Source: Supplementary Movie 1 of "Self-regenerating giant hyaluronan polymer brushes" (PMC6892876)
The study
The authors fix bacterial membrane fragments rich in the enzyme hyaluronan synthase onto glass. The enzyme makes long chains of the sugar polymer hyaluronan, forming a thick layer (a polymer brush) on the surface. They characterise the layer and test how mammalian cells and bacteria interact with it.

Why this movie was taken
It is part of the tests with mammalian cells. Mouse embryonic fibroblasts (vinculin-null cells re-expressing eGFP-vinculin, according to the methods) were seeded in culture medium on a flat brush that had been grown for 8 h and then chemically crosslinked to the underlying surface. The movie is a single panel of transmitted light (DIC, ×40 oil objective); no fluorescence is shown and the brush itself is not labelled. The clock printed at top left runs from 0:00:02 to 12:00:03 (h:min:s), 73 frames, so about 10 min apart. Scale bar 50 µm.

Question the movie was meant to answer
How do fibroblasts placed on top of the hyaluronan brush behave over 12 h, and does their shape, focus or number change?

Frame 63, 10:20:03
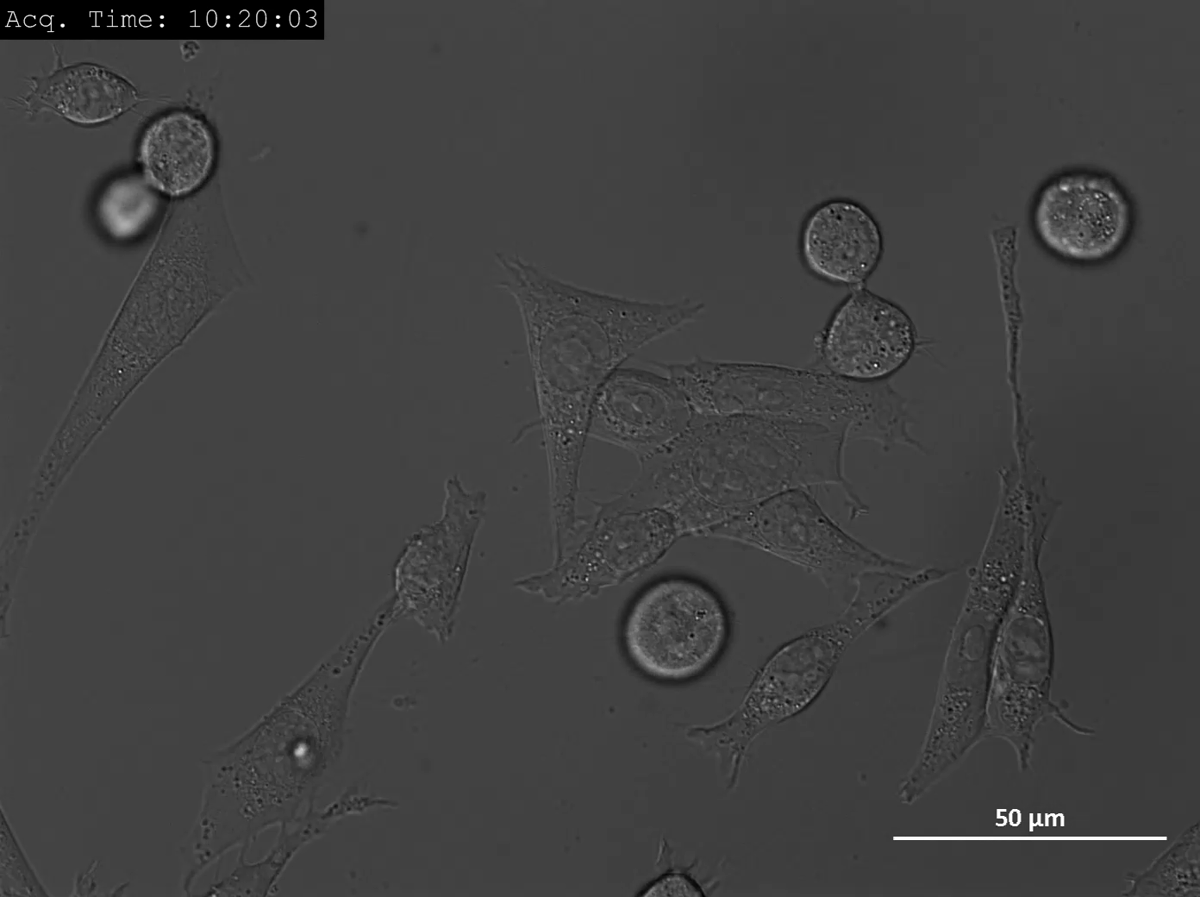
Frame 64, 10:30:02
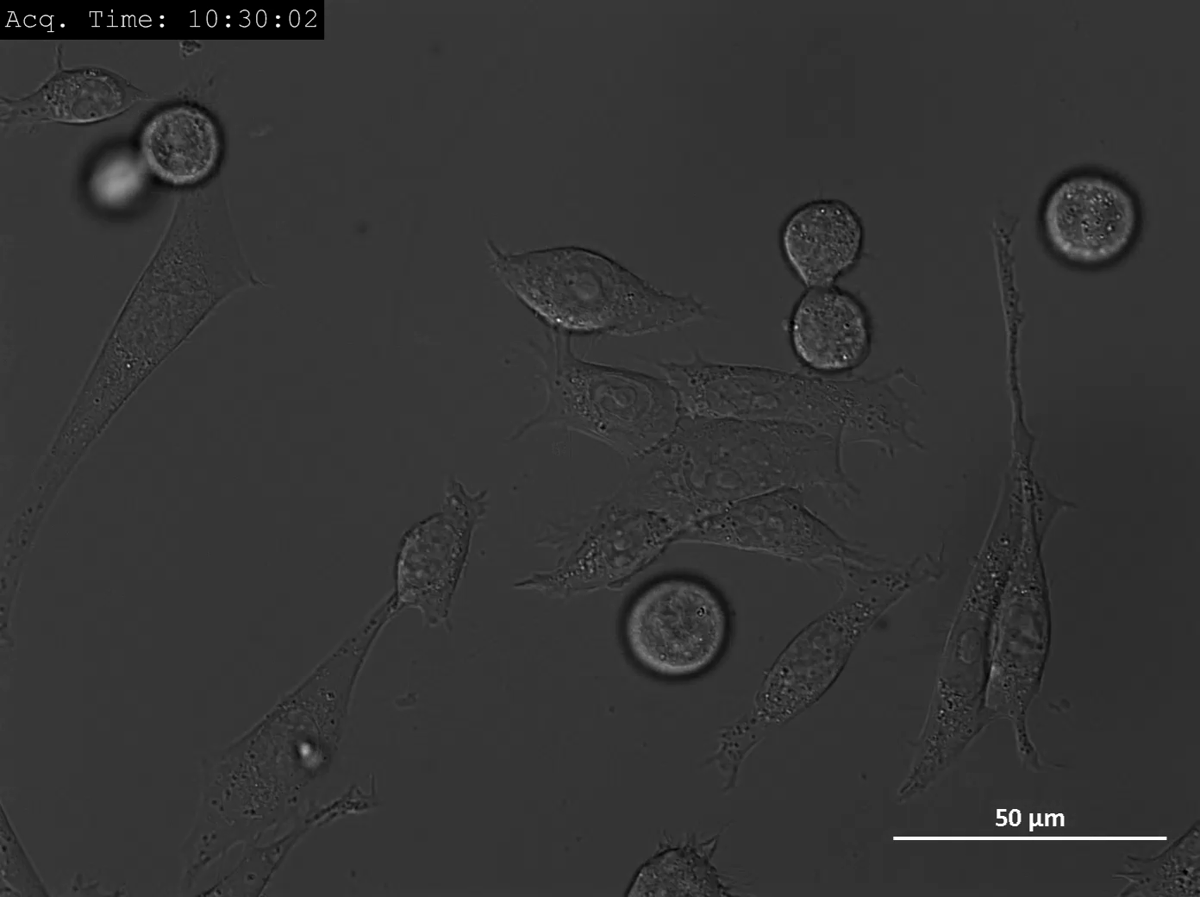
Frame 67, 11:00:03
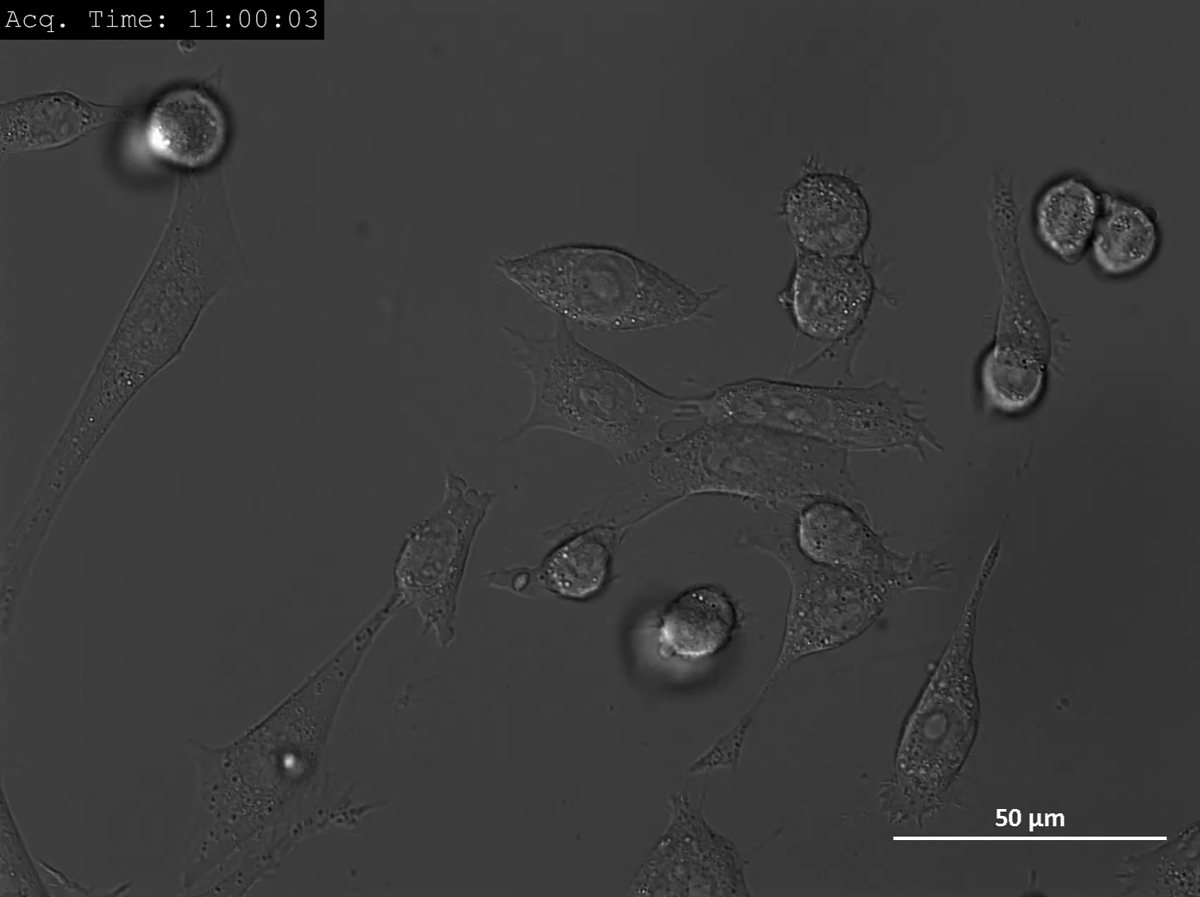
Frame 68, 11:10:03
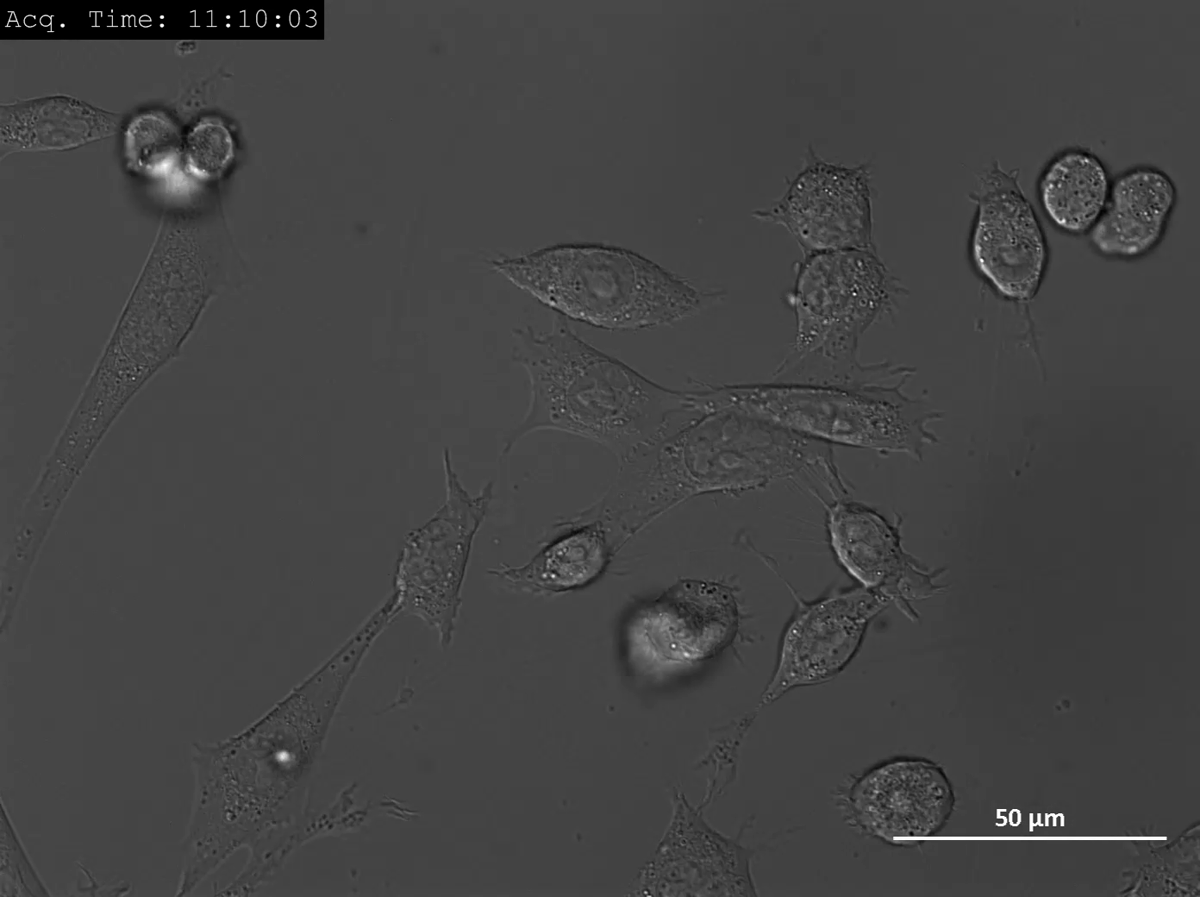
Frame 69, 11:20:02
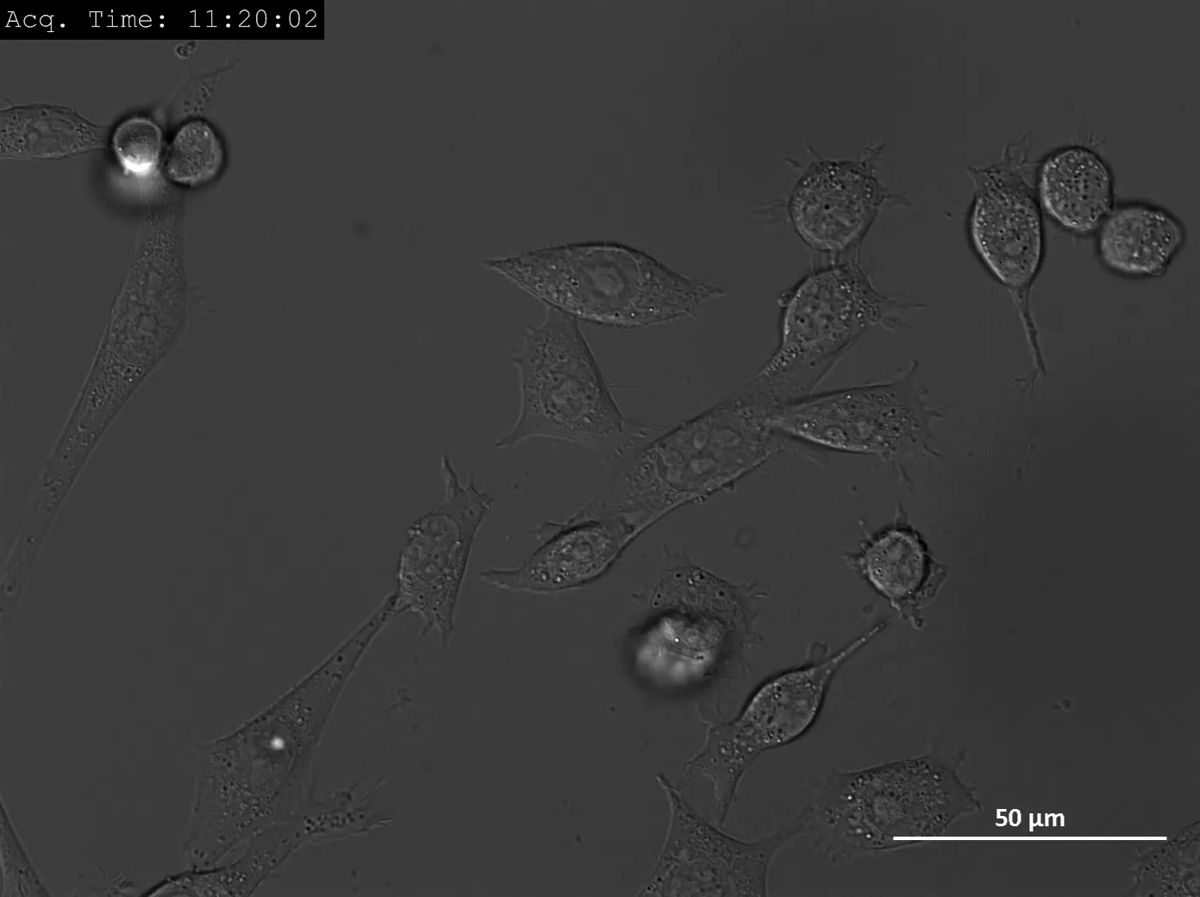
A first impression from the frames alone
Abrupt losses of grip bunch together in the last 90 minutes. Seen: between 10:20 and 11:30 the three-armed cell loses its tail, the two lowest cluster cells part, the right spindle and then its partner recoil, the lower-right pair separates, and the long flat cell recoils about 25 µm. Earlier recoils, such as 8:30, were more isolated. Inference: failures may propagate mechanically through contacts, but the right spindle pair is largely separate from the cluster, so a shared cause is possible: brush or base peeling under load, a medium or temperature change, light stress, or rising contractility. Late divisions overlap in time and may also disturb neighbours. Sampling of later frames is denser, so the bunching needs a full count.

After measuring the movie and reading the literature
Late fibroblast recoils are real, bunching unproven
Nine of 21 abrupt withdrawals counted in one movie of fibroblasts on a hyaluronan layer fall in its late 70-minute window, but they follow a rise that began at about 8 hours, and neither a special late cascade nor spread through cell contacts is established.

What cannot be tested comes first. This is the paper's only movie, one field, with no glass time-lapse and no traction or brush label. Whether these recoils depend on the hyaluronan layer is therefore open.

The named events are real. A three-armed cell drops one arm at 63→64. At 66→67 the two lowest cluster cells part, and the right-hand pair separates with its upper cell jumping about 38 µm towards its upper tip. The partner loses its tail at 67→68, the lower-right pair separates at 68→69, and the long flat cell recoils about 28 µm at 69→70. Brightness is steady and spindles elsewhere stay put at 66→67.

I counted abandoned cell area from frame 15, removing divisions, floating cells and debris by eye. Of 21 withdrawals, 18 come after frame 48 and 9 in the late window (frames 63–69), against 5 in the 8:00–9:00 burst. The late window is not distinguishable from that burst (p = 0.42). The best seven-interval window gives p = 0.0025 over the whole span but 0.16 within the post-8 h period, and 0.71 once linked events are merged. Evidence the other way: with larger cut-offs the late window stands out more (5 v 1 at ≥250 µm²). The detector missed some thin tails before 8:20, and one unblinded reader classified the events. A higher late rate is thus shown for this field only; a distinct late cascade is not.

Spread through contacts was tested by asking whether events close in time are close in space. They are not significantly so at 30 µm (p = 0.12) or 50 µm (p = 0.29). At 80 µm p = 0.038, the best of 18 uncorrected tests; a planted cascade was detected, with modest power. Even so, the two groups failing at 66→67 are only about 4 µm apart and had touched earlier, so 'largely separate' is too strong.

I favour ordinary adhesion release by elongated, few-tipped, contractile fibroblasts (about 65%). This is inferred from geometry, not measured. Neighbouring divisions may contribute. A shared shock is less likely because other spread cells hold, but temperature and light are unrecorded. Peeling of the base lacks support: remnants stay fixed where cells had been, though the brush is invisible.

The paper reports adhesion, proliferation, digestion and viability, not recoil. Abrupt fibroblast tail retraction is known (PMC10881163). What remains is a weak lead needing several fields, a glass control and one-minute sampling.

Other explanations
1. Chance clumping on a raised post-8 h rate (about 50%; compatible with the best explanation). For: p = 0.16 from frame 49, 0.71 with linked events merged. Against: p = 0.0025 over the whole span, and larger events favour the late window, 5 v 1 at ≥250 µm².
2. Neighbouring divisions contribute (about 20%). For: a rounded cell beside the right spindle's upper tip divides at 66→67; another round cell shrinks and lifts beside the low pair from 64→65. Against: the spindle end next to that division holds while the far end lets go. Not tested statistically.
3. Brush or base peeling (about 7%). Against: remnants keep their place from 67 to 73 after the right pair leaves, and faint lines remain after the flat cell leaves. Weak, because the brush is unlabelled; Supplementary Fig. 15 shows it patchy at 12 h.
4. Field-wide shock: medium, temperature, light or focus (about 10%). For: two groups fail at 66→67. Against: top and left spindles keep their shape at that step, brightness is steady, and cells respread. The paper's 6 dead of ~3000 comes from other samples. Temperature and light are not recorded in the movie.
5. Sampling artefact of the first reader's stills: rejected for the rise, since all intervals from frame 15 were counted; it did contribute to the claim that earlier events were isolated.

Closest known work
PMC10881163 (opened at passages), nearest: fibroblasts show 'irregular, abrupt retractions of a narrow trailing edge', and mesenchymal tail retraction often seems passive through adhesion release. Same: event type. Different: no brush, no event timing across neighbours.
PMC4766498 (opened at passages): drug-induced retraction in fibroblasts. Same: edge retraction. Different: imposed stimulus.
PMC5988567 and PMC4552721 (abstracts only): contact redistributes forces and disassembles matrix adhesions in neural crest. Same: separation at contacts. Different: cell type and substrate.
PMC6299284 (abstract only): vinculin raises traction in mouse fibroblasts.
PMC6892876 (source, opened at passages): same movie, no recoil reported.
Left as new: only a one-field count of recoils over 12 h on a hyaluronan brush.

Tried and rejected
First segmentation followed compression blocks: discarded. Second filled gaps between cells and gave false or inflated losses (1058 µm² at 40, 1448 µm² at 50): replaced in a check. Whole-frame registration was dominated by moving cells; patches were used instead, and some of those also move. The contact-distance test, not run for the first version, was run: no significant clustering at 30 or 50 µm, p = 0.038 at 80 µm uncorrected. The cut-off was varied from 80 to 250 µm²: the post-frame-48 rise persists, and the late excess over 49–55 ranges from 13 v 9 to 5 v 1. Change in the dark shade at right: none.

